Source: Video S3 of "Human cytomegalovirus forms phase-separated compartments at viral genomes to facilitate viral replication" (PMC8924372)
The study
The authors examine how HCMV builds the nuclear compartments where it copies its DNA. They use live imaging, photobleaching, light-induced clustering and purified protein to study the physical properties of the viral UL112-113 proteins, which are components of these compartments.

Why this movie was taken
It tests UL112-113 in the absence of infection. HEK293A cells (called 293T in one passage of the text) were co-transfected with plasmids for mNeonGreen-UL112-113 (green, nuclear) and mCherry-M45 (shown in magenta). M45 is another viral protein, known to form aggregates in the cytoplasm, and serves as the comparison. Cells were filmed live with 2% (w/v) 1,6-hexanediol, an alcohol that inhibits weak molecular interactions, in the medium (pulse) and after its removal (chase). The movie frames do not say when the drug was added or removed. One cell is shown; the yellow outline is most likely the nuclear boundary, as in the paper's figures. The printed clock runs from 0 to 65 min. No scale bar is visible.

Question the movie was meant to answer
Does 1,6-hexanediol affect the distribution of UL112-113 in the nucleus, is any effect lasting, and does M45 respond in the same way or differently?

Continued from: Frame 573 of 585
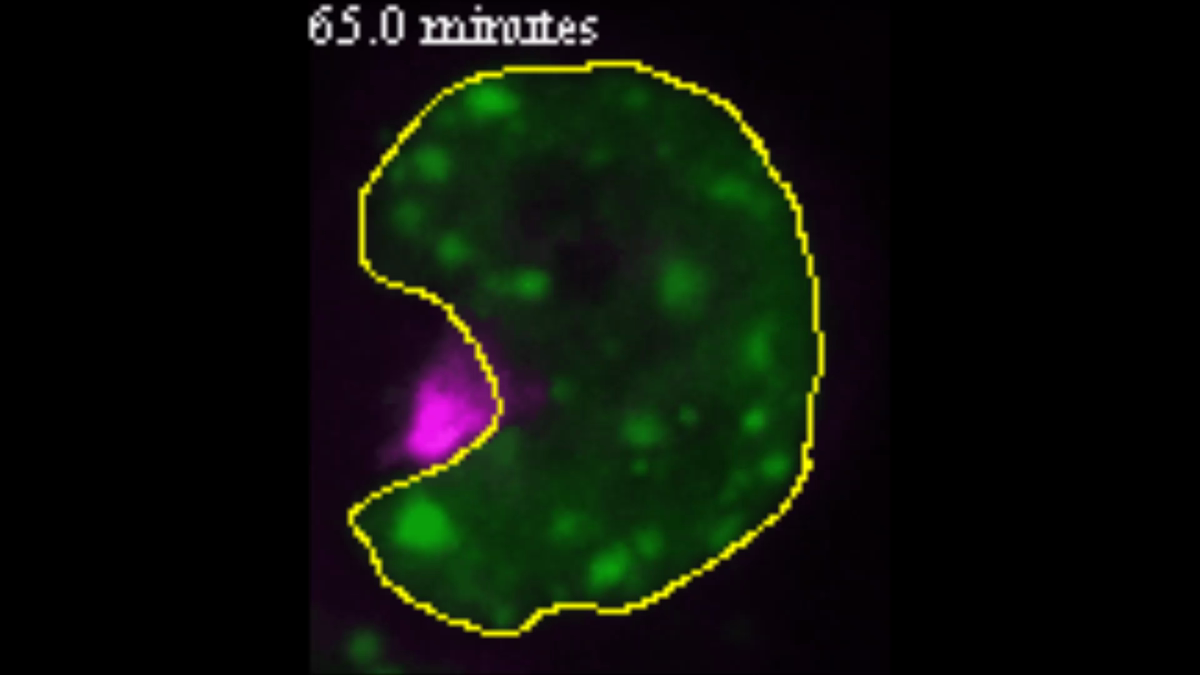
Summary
UL112-113 assembles into nuclear condensates without infection, and hexanediol shifts it reversibly between these and the nucleoplasm. At pulse 0 min, one large rounded body, several smaller ones and many foci stand above a faint pool. Changes to 15 min are ambiguous because the nucleus broadens and bodies move in depth. Condensed signal in the imaged plane then falls by about two thirds between 15 and 25 min, partly through focus, drops again by 40 min and is under one per cent of the nuclear signal by 50–60 min, leaving a few small foci in a modestly brighter pool. Weakened intermolecular contacts would explain this.

The same cell begins the chase still dispersed. Weak bodies emerge by 5–10 min, multiply sharply by 15 min and approach a plateau by 25–30 min, at about the condensed level seen 5–15 min into the pulse, while the pool dims, as expected if released molecules regather. Some grow at surviving foci and others probably nucleate anew. To 65 min they persist, and the largest slowly widens, with no clearly completed fusion.

M45 remains a dense, irregular cytoplasmic aggregate throughout. Its in-plane profile shrinks to about half by 45–60 min and widens again in the chase, but its core stays bright.

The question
Hexanediol exposure is followed by strong but incomplete dispersal of UL112-113, and the effect is largely reversible. M45 responds differently: its aggregate persists, although movement in depth or some loss from its edges may explain its smaller profile. Frames 91, 167, 211, 257 and 271 show the loss; 377 and 451 show recovery, and 573 its endpoint. The pool's opposite, modest changes make bleaching or focus alone unlikely explanations.

The movie answers clearly for this cell, but only partly for mechanism. Title cards separate pulse and chase, but the exact moments of addition and washout are unmarked. It shows one cell, without an untreated control, and the two proteins occupy different compartments. Other work attributes UL112-113 condensation to weak contacts between its disordered regions [PMC9147375]; sensitivity here fits that but does not prove a liquid state, and indirect drug effects remain possible.

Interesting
1. UL112-113 returns as many mid-sized bodies without its original dominant one, and the largest then gains about 40 per cent in profile area from 25 to 65 min while total condensed signal hardly changes. Simultaneous nucleation followed by slow coarsening could explain this. I am moderately sure of the pattern, less of the cause, because one plane may miss bodies or show a body flattening. Longer volumetric imaging, measuring total condensate volume, would test it.

2. UL112-113 disperses over most of an hour but regains most of its condensed signal within 15–25 min, and some small foci outlast large bodies. In the paper's companion movie, an infected cell at 24 h also takes about 30–35 min to lose its large body, keeps small foci and regains bright bodies within 5–10 min, so the asymmetry is not unique to this cell. The foci might be anchored to chromatin or another scaffold and act as seeds; my confidence in that is low to moderate. Timed washes, tracking in depth and DNA-binding mutants would help.

3. The nuclear profile grows by about 60 per cent in the first 15 min of the pulse, stays broad through the chase and remains indented around M45. Other work reports smaller nuclei after 10–30 min of hexanediol [PMC8369800], and the companion infected nucleus narrows, so this broadening may be cell spreading or rotation rather than a drug effect. M45 might sit at an aggresome-like site. The shape change is clear; the causes are guesses. Nuclear volume measurements in untreated and untransfected cells, plus centrosome and vimentin staining, would test them.

